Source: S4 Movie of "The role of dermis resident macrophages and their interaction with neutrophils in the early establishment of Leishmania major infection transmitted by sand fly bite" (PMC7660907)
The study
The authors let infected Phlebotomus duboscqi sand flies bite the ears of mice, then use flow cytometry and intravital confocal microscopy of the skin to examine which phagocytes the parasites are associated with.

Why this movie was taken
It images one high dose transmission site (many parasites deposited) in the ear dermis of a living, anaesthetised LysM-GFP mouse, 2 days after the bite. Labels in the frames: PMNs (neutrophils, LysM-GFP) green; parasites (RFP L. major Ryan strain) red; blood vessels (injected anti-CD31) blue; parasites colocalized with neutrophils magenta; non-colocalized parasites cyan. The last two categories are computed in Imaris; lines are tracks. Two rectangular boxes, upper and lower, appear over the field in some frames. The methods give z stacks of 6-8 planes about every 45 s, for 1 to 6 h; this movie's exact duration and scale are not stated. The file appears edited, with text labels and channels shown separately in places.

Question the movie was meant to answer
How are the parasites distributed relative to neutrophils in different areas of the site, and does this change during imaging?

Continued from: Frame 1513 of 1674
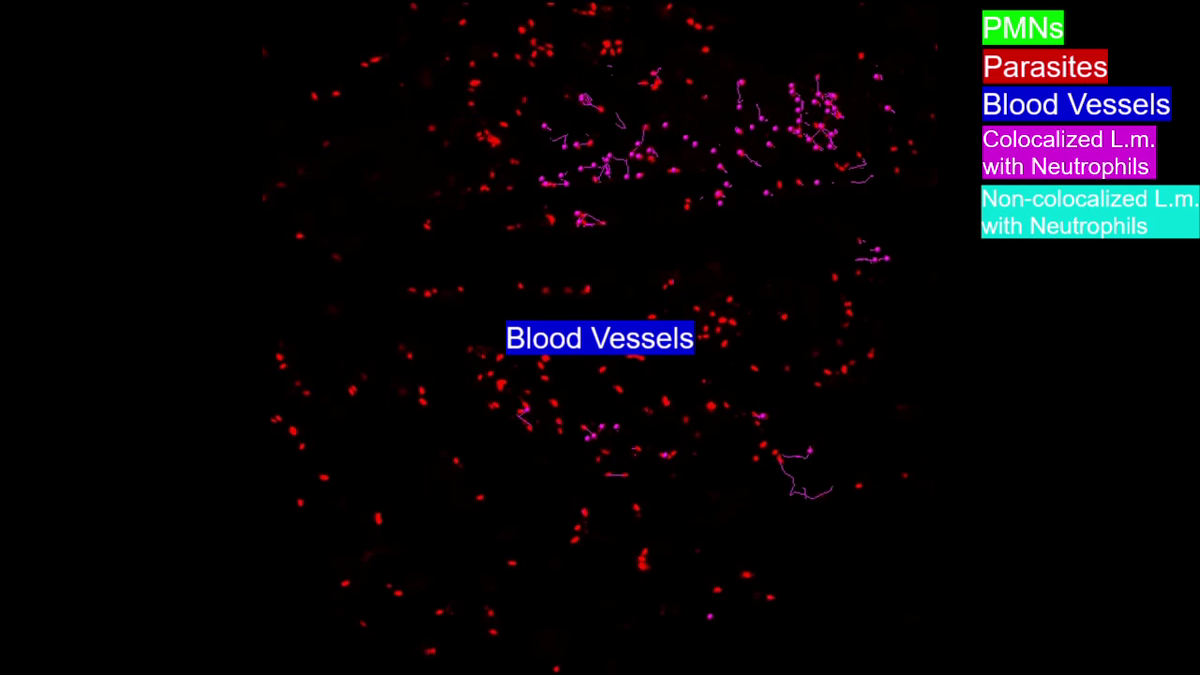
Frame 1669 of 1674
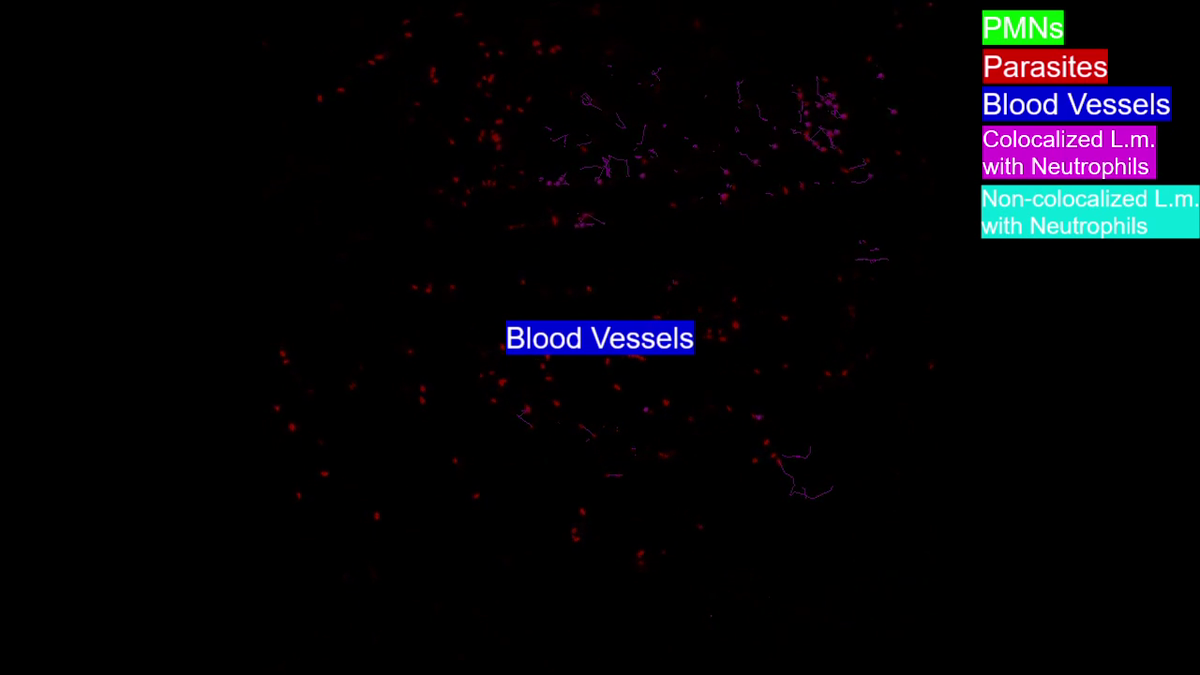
Neutrophil contact comes and goes on fixed parasites, and the persisting RFP now shows it directly. In the sparse strip, one row member gains and loses its colocalized mark, then one of the pair does the same, and all remain in place. Several parasites in the Region 1 column and along its edge facing the strip also stay visible after losing marks.

Mid-Region 1 differs. Many marks vanish there with little RFP left behind, while unmarked parasites beside Region 1 stay bright and more come into view, so reclassification or uniform bleaching cannot explain the loss. A tilt or depth change is the best explanation, because a parasite group there blurred in place and neighbouring GFP cells dimmed with it in the raw replays. Neutrophils may also have carried some parasites away or killed some, but nothing here shows it. The chain of fixed parasites beside the long Region 2 path remains after the marked traveller has crossed it, so the carrier neutrophil did not clear it.

Overall, neutrophil association stays concentrated in Region 1 and becomes patchier, while Region 2's mostly stationary, unmarked parasites fit sessile hosts, probably macrophages. The final dimming is a fade-out.

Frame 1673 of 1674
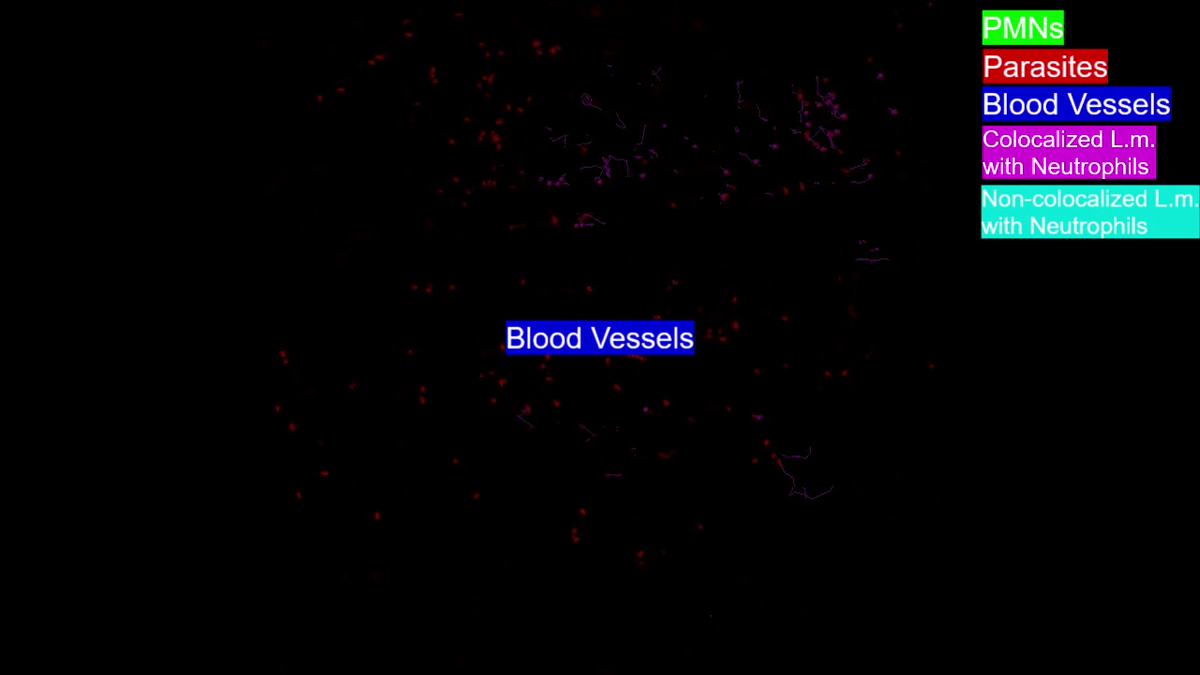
The infection site does not visibly change over these last frames: every parasite and colocalized mark keeps its place while the whole picture dims evenly, so this is the closing fade-out rather than loss of parasites or of neutrophil contact.

The end state is therefore the one already described. Colocalized parasites remain gathered in the Region 1 column and, more sparsely, through mid-Region 1. Region 2 retains many RFP parasites with only a few marked ones among them. The regional difference thus outlasts the imaging run, even though individual contacts come and go. Probably a lasting neutrophil focus keeps renewing contact in Region 1, while most Region 2 parasites sit in sessile hosts such as dermal macrophages. The movie labels no macrophages and cannot separate uptake from overlap, so the identity of those hosts has to come from other evidence, such as the study's flow cytometry.

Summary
Two days after the bite, motile neutrophils share the dermis with *L. major* that mostly stays fixed. The file replays one imaging run ten times, so frame numbers mark replays rather than elapsed biology; the real duration is unstated. In the raw-signal replays (173–337, 505–669), LysM-GFP cells crowd Region 1, regroup and line up along a thin vessel, while Region 2 holds few of them despite its CD31-labelled vessels. One GFP cell carries a parasite across a fixed parasite chain in Region 2 and leaves the chain behind. The parasite-only replay (341–501) shows parasites spread well beyond the infiltrate; about 70% are still in place at mid-run. In the classified replays (701–1509), neutrophil overlap with stationary parasites appears and disappears, so contact is often brief, whereas the Region 1 column remains a lasting focus. The last replay (1513–1673) confirms that several parasites stay in place after losing colocalization. A persistent cue probably sustains neutrophils in Region 1; elsewhere sessile, unlabelled hosts probably hold the parasites. Dermal macrophages are the best candidates: they are stationary and can acquire *L. major* from infected neutrophils (PMC11542019). Dimming of GFP and CD31 fits bleaching, with some change in imaged depth.

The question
The movie answers this partly. The regional difference is clear: at the start of the run about 62 of 100 classified Region 1 parasites are colocalized, against about 9 of 52 in Region 2 (frame 1180). During imaging both regions lose about two fifths of their marks, and Region 1 falls to about a third colocalized, against one of 29 in Region 2 (frame 1318). Individual parasites gain and lose colocalization (frames 1005, 1325, 1669), but the regional contrast persists. The true size of the Region 1 decline is uncertain, because GFP bleaching and depth loss both lower the count. Mid-Region 1 also loses most of its visible parasites while the tissue beside it gains some, which points to a tilt or depth change rather than killing. Overlap does not prove uptake, and parasites outside the two regions were apparently not classified.

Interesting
1. A neutrophil carrying a parasite passes over a chain of fixed parasites near the Region 2 vessel fork and moves off with its own cargo (frames 508–562, 1180–1234). I am confident that GFP and RFP travel together, less so that the parasite is internalised. Finer depth resolution and a membrane or phagosome marker would test it.

2. A neutrophil curls around the parasite pair in the sparse strip, then leaves it in place (frames 607–625, 943–961). It may probe parasites already shielded inside another host; a dim GFP body stays beside them. I am confident of the visit, but unsure of shielding. A later one-step gain by both parasites (frames 988, 1325) is probably flicker. Imaging with a macrophage label would test this.

3. The Region 1 column loses and regains neutrophil overlap and still has about half its parasites colocalized late, while mid-Region 1 declines further (frames 837, 1221, 1509). Damage, dying cells or infected hosts there may emit a lasting attractant. I am moderately confident of the focus, but its cause is a guess, and better focus there could exaggerate the difference. Labelling collagen damage and cell death, then blocking LTB4 or CXCR2 signalling, with deeper stacks, would test this.

